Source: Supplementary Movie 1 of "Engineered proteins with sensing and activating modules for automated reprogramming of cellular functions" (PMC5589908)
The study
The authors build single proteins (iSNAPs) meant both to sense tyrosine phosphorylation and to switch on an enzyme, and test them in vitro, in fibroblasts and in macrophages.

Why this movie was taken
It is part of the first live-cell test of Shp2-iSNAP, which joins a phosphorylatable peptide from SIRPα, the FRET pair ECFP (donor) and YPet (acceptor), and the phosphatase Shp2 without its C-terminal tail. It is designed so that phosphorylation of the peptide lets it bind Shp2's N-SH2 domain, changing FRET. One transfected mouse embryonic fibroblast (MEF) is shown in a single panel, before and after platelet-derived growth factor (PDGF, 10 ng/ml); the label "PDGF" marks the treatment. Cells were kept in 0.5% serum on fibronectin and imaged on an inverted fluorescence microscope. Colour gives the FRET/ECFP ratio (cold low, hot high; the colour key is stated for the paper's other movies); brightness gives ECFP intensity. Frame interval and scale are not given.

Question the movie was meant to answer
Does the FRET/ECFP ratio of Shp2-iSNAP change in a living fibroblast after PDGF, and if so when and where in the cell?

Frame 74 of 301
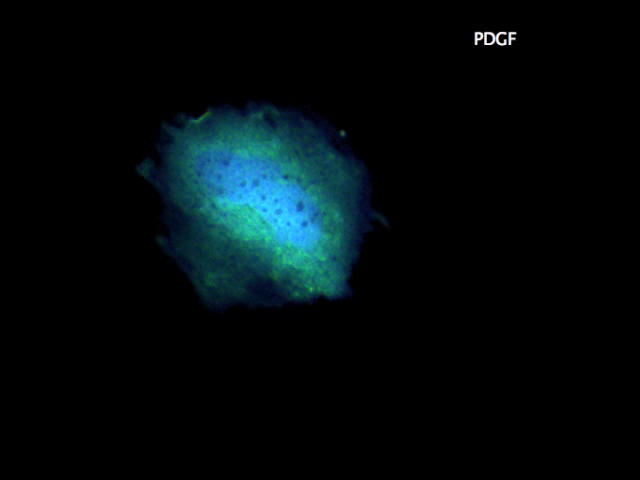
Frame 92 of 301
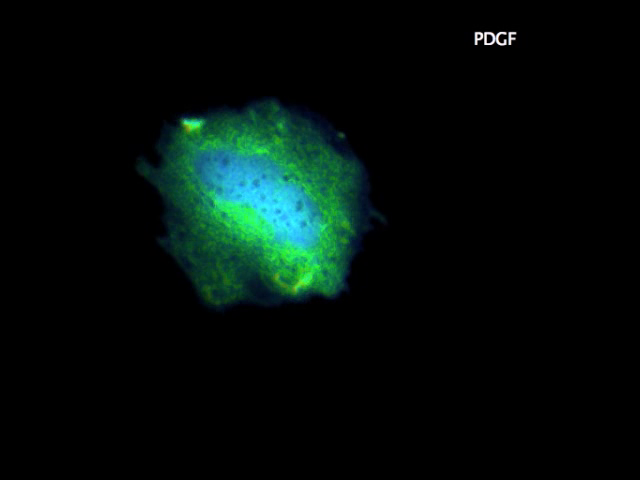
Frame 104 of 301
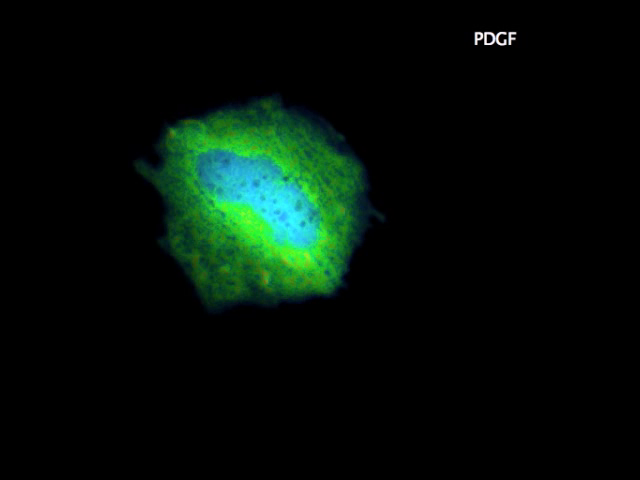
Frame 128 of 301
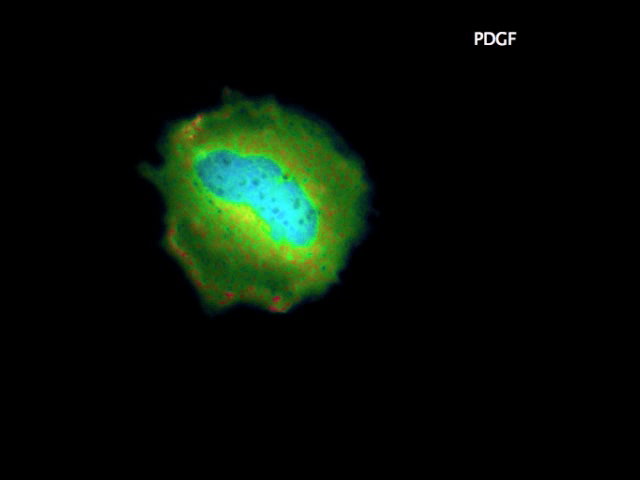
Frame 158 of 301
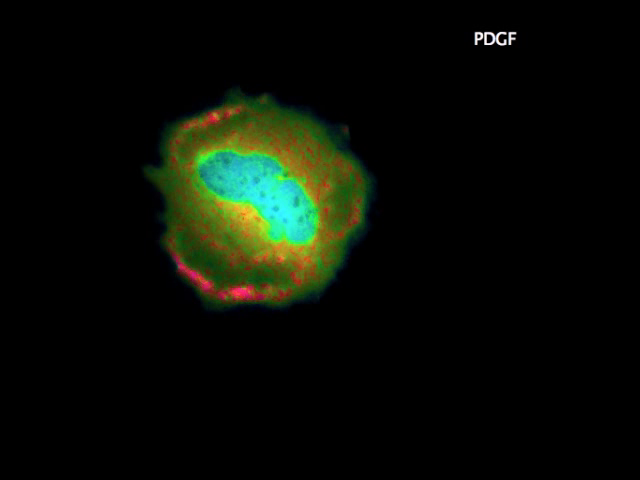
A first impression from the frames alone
Sensor in the nucleus is largely spared from the PDGF response. Seen: nucleus and cytoplasm read alike before PDGF. The cytoplasm then climbs to a high plateau while the nucleus shifts only slightly, with a sharp border for the rest of the movie. Dim and bright parts of the nucleus read alike, and equally bright cytoplasm reads far higher, so saturation is not the general cause. Inference: the nucleus may lack kinase access or have stronger phosphatase activity, and phosphorylated sensor must exchange slowly with it. Docking could also alter transport, for example by a cytoplasmic partner retaining phosphorylated sensor.

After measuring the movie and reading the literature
Growth-factor signal barely reaches the nucleus
In the one fibroblast shown, PDGF switches on a fluorescent tyrosine-phosphorylation sensor through the cytoplasm, while over the nucleus the reading changes far less; why is untested.

How far a signal from a membrane receptor reaches into a cell depends on where kinases meet their substrate, how fast the substrate moves and how fast phosphatases undo the mark. The tests that would name the cause here (FRAP, nuclear-targeted sensor, optical sections, phosphatase inhibition) cannot be run on these files. What follows is one cell of one.

The observation holds. Before PDGF, nucleus and cytoplasm share a colour, 209.6 and 210.5 degrees of hue; at plateau they are 171 and 27. Read against the printed colour bar, that is about 5% over the nucleus and 34% around it. These ratios are approximate. At matched brightness the compartments still differ by about 150 degrees, so saturation is not the main cause. A flat blue patch in the last frames looks clipped, but is late and local.

The small nuclear rise is 15-18% of the cytoplasmic one. It shows no delay, and the nucleus does not climb during the last 15 minutes. Phosphorylated sensor seeping in and accumulating would give a delayed, continuing climb. Blur from cytoplasm above and below the nucleus would give a prompt, small copy. The match to blur is imperfect: the nucleus reaches half-rise about a minute early, drifts slightly down at plateau, and is no lower in its depth than overall. Errors in reading the palette could cause this, but I have not shown that.

The likeliest explanation is ordinary: kinases act outside the nucleus, and a sensor just under 150 kDa crosses pores slowly. This supports the first reader's kinase-access and slow-exchange ideas as inference. Dephosphorylation in the nucleus, including by the sensor's own phosphatase, would look similar. A fragment that cannot respond is less likely, given equal baselines, but not excluded. Retention by a partner is not needed and not tested.

The source paper prints this contrast in Fig. 1e, apparently for this cell. I found no comment on it and no trace split by compartment. The other three movies use membrane-fused sensors in macrophages and cannot test it. The nearest other work reports PDGF receptor activity confined near membranes and a distinct nuclear pool of a Src sensor. Only the measured size and time course in this cell are added.

Interest is low to modest: the picture is published, there is one cell, and the expected mechanism suffices. Import- and export-tagged sensors, confocal imaging and pervanadate would separate the rivals.

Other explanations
1. Nuclear dephosphorylation (including by the sensor's own phosphatase domain) removes phosphate from sensor that enters. For: also gives a low flat nuclear plateau; the slight fall at plateau fits. Against: no positive evidence. Not tested. 0.15.
2. Nuclear signal is partly a truncated fragment (for example peptide-ECFP-YPet without Shp2) that cannot respond. For: small fragments enter nuclei; the only sensor blot seen is in vitro and cropped. Against: equal baselines, though the linker might set both. Not tested. 0.10.
3. Saturation, palette or background artefact as main cause. For: clipped-looking late patch, some hue dependence on brightness. Against: about 150 deg difference at equal brightness. 0.03.
4. A cytoplasmic partner retains docked sensor. For: established receptor-complex binding by SH2 domains. Against: no evidence; nuclear loss could not be measured, as display brightness depends on colour. 0.03.
Other or mixed causes: 0.04.

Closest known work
Nearest: PMC5589908 (opened), same sensor and stimulus; Fig. 1e shows the contrast. Left as new: only its measured size and time course in that one cell.
PMC5431615 (passages opened): PDGFR FRET sensor in MEFs; membrane-tethered versions respond, the untargeted one shows no significant change. Same: PDGF, MEFs, spatial limit. Differs: no nucleus-cytoplasm comparison in the passages; here the cytosolic sensor responds.
PMC2517613 (passages opened): untargeted Src sensor in cytoplasm and nucleus; poor fit to a diffusion model put partly down to the nuclear pool. Same: a distinct nuclear pool. Differs: mobility, not a stimulated ratio difference.
PMC11048185 (passages opened): CSK sensor with PDGF; no nuclear comparison in passages read.
PMC2211399 (searched for 'nucle'): ZAP-70 sensor; no nuclear comparison found.
PMC9437005 (passages opened): size barrier of the nuclear pore.
PMC7215861 (not opened; abstract): nuclear functions of Src, so a kinase-free nucleus cannot be assumed.

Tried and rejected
Fixed-coordinate sampling fell mostly on background, discarded. Saturation as main cause: rejected by brightness-matched hue. Delayed entry into the nucleus: not supported by lags 0-9 min or the exchange fit; a nuclear lead was not tested. Display intensity ratio nucleus/cytoplasm (about 1.6 to 1.8 and back): unusable for transport, as it depends on colour and donor quenching. Other movies: unsuitable as controls. Literature searches: checks. BMC Biol PMC2788528 and the SHP2 proximity-labelling preprint: no useful match.

